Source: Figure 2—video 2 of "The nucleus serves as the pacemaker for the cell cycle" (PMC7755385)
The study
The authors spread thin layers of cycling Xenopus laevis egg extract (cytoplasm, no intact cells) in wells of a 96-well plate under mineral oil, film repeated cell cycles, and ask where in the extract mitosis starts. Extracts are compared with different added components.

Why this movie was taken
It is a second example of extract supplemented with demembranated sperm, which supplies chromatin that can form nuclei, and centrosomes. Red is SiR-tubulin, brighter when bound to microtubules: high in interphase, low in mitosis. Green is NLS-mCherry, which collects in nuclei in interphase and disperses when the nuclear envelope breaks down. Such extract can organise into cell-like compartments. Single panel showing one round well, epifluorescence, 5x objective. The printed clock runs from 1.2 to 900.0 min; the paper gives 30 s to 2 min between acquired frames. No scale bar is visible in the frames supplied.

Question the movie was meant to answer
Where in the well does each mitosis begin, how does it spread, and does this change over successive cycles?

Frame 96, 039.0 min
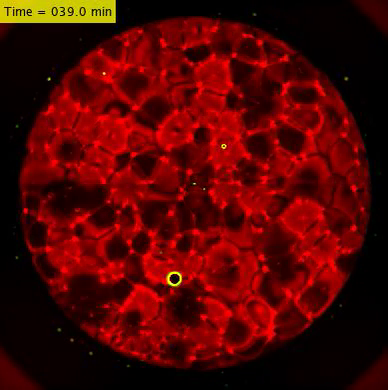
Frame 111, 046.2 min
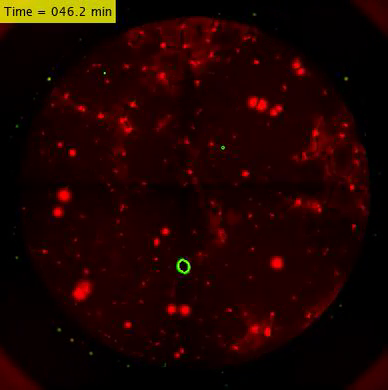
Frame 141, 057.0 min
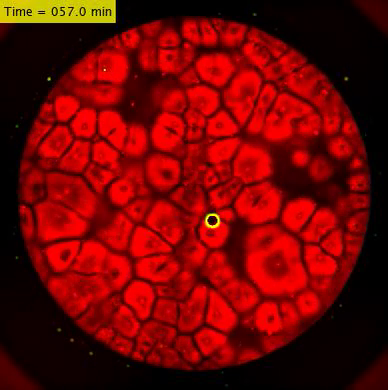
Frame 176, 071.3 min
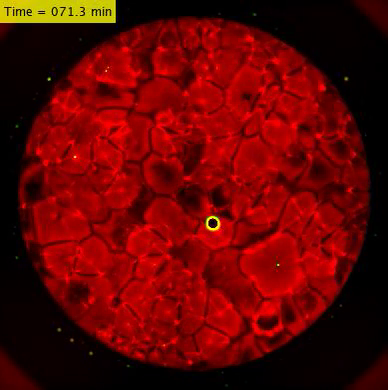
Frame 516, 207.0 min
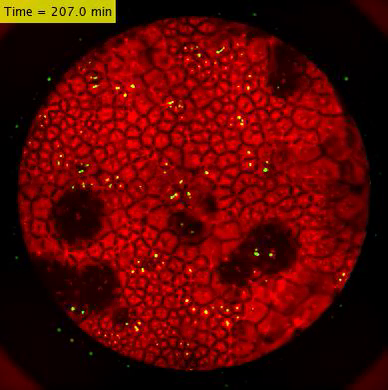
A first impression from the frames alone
Nuclear reporter loss falls progressively behind microtubule loss. Frames: at 36 min puncta vanish at about the time SiR-tubulin falls. At 207 min two puncta remain in a void, and at 284, 361, 488.5, 619 and 721 min a band of filled nuclei sits within already cleared cytoplasm. The notes measure a lag rising from about zero to 5-6 min. Established: both events are downstream of Cdk1 activation. Inference: a slower Cdk1 rise could separate two thresholds, or the envelope may become harder to break down. Two mitotic outputs uncoupling within one preparation is not explained by the background.

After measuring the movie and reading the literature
Nuclei empty later after microtubule loss over cycles
In two wells of cycling frog-egg cytoplasm with sperm, nuclei at first lose their imported fluorescent protein almost as local microtubules collapse, but over about ten hours they come to lose it about 5 to 6 minutes later, and this shift begins while cycle length has changed little.

What cannot be tested comes first: the films show a nuclear reporter, not the envelope, and no Cdk1 sensor. The cause is open. One test also came out partly against a clean reading: late in Figure 1-video 1 the delay follows local cycle length rather than elapsed time.

At mitotic entry frog-egg cytoplasm takes down interphase microtubules and nuclei release imported proteins. For each trackable nucleus I timed half-loss of NLS-mCherry against half-loss of SiR-tubulin in the surrounding ring. In the main movie 26 of 84 nuclei emptied more than 1.6 min after their microtubules at 90-200 min, and 586 of 626 did at 560-700 min; the median went from 0.5 to 5.1 min. Then it eased to 4.6, so the rise is not open-ended as the first reader implied. Fake spots planted with known delays were recovered to within 0.34 min throughout. The trend survives other red levels and brightness matching, although brighter nuclei do go later within a cycle, and size is unresolved at this magnification.

All four other wells I measured end higher than they start, two clearly: the other sperm well (1.0 to 6.4 min) and lambda DNA with centrosomes (2.8 to 4.9, then 4.4). Lambda DNA alone soon goes flat, and the centrosome well has few nuclei. Only the two sperm wells begin near zero.

Is this just the cycle slowing? Not at first. Among nuclei whose measured period was 28-33 min, the delay in Figure 1-video 1 rose from 0.8 min (n=58) to 3.1 (n=847), and in the main movie from 0.2 (n=56) to 1.5 (n=21). In the lambda-plus-centrosome well period later goes from 58 to 99 min while the delay falls slightly. But at 400-500 min in Figure 1-video 1 slower places lag more (3.1, 4.0, 4.8 min), and longer-period bands show no rise with time. So a simple stretching of one Cdk1 ramp is disfavoured, also because microtubule collapse slows only from about 2.7 to 3.6 min in the main movie, while a change in the ramp's shape remains possible. The abrupt nuclear drop argues against a slow leak.

Unfinished replication delays envelope breakdown in this extract system through Wee1/Myt1 (PMC7948514). That is the nearest known result; here replication is unlabelled and local density predicts poorly.

The paper calls the signals temporally coupled. Figure 1F displays a green tail of a few minutes, and 1E longer tails late; Figures 2, 4, 5 and the supplements opened do not plot nuclear loss. Limited searching found no report of the drift. What is new is its measurement: in late cycles nuclear and microtubule reporters are not interchangeable clocks.

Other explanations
1. Slower or reshaped common Cdk1 rise crossing two thresholds. For: at a given time longer-period nuclei in Fig 1-video 1 lag more (3.09, 3.99, 4.80 min); lag correlates weakly with red fall time within bins (rho up to 0.34 in the main movie). Against a simple stretch: lag rises in a fixed period band (n=2569 over 100-600 min epochs including 0.77 to 3.09) and lag/fall-time rises about ten-fold in the main movie. A changed curve shape is not excluded. 0.4.
2. Ongoing replication at mitotic entry delaying breakdown through Wee1/Myt1 (PMC7948514). For: direct precedent in extract. Against: local nuclear density correlates inconsistently (rho 0.40 to -0.39). Not testable here: no replication label; aphidicolin wells make almost no nuclei (Fig 4E, K-L). 0.2.
3. Nuclear size or brightness. For: brighter is later within cycles. Against: matched nuclei keep the trend. True size unresolved. 0.1.
4. Reporter retained after breakdown. Against: abrupt fall. 0.1.
5. Detection, display or timing artefact. Against: planted spots and other wells. 0.03.

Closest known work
Nearest opened: PMC7948514 - ongoing replication forks delay envelope breakdown in Xenopus extract via Wee1/Myt1. Same event delayed, but imposed, in one round, without comparison to microtubule loss. Left as new: the per-nucleus delay against local microtubule loss and its growth over cycles. PMC7755385 (source, opened): displays a lag, does not measure its growth. PMC7314552 (opened, passages): uses GFP-NLS loss and a microtubule reporter as alternative entry markers; no paired per-nucleus timing in the passages read. PMC5922972 (opened, passages): securin degradation lags breakdown consistently each cycle; a different pair of events. PMC5778756 (abstract only): two-step microtubule disassembly in human cells. A paper on compartmentalised cyclin B1-Cdk1 timing was searched for and not returned, so it is unchecked.

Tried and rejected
Period as sole driver: rejected for the early rise, not for the later part. Regression: elapsed time 1.06 min per SD, brightness 0.36, microtubule-low duration 0.35; but after 600 min time is -0.13 and microtubule-low duration 0.42, so time no longer explains anything there. Constant loss-to-regrowth interval: holds only in the main movie to about 460 min (7.0-7.4 min, then 4.3-5.2); in Fig 1-video 1 it drifts 7.9-8.2 to 5.4 and in Fig 5-video 2 5.9 to 4.5, so I drop it as a general rule. Extract age rather than nuclear generation: suggested by Fig 4-video 1 (2.6-3.8 min at 340-500 min, n 14-25 per bin) but static dust contaminates it. Area matching failed because nearly all spots share one size class. Autocorrelation periods of 21 min in late Fig 5 movies are failures and were replaced by direct periods for Fig 5-video 2. Red fall times before 300 min in Fig 1-video 1 (5-10 min) are inflated by slow interphase decline, so the fall-time argument rests on the main movie alone.

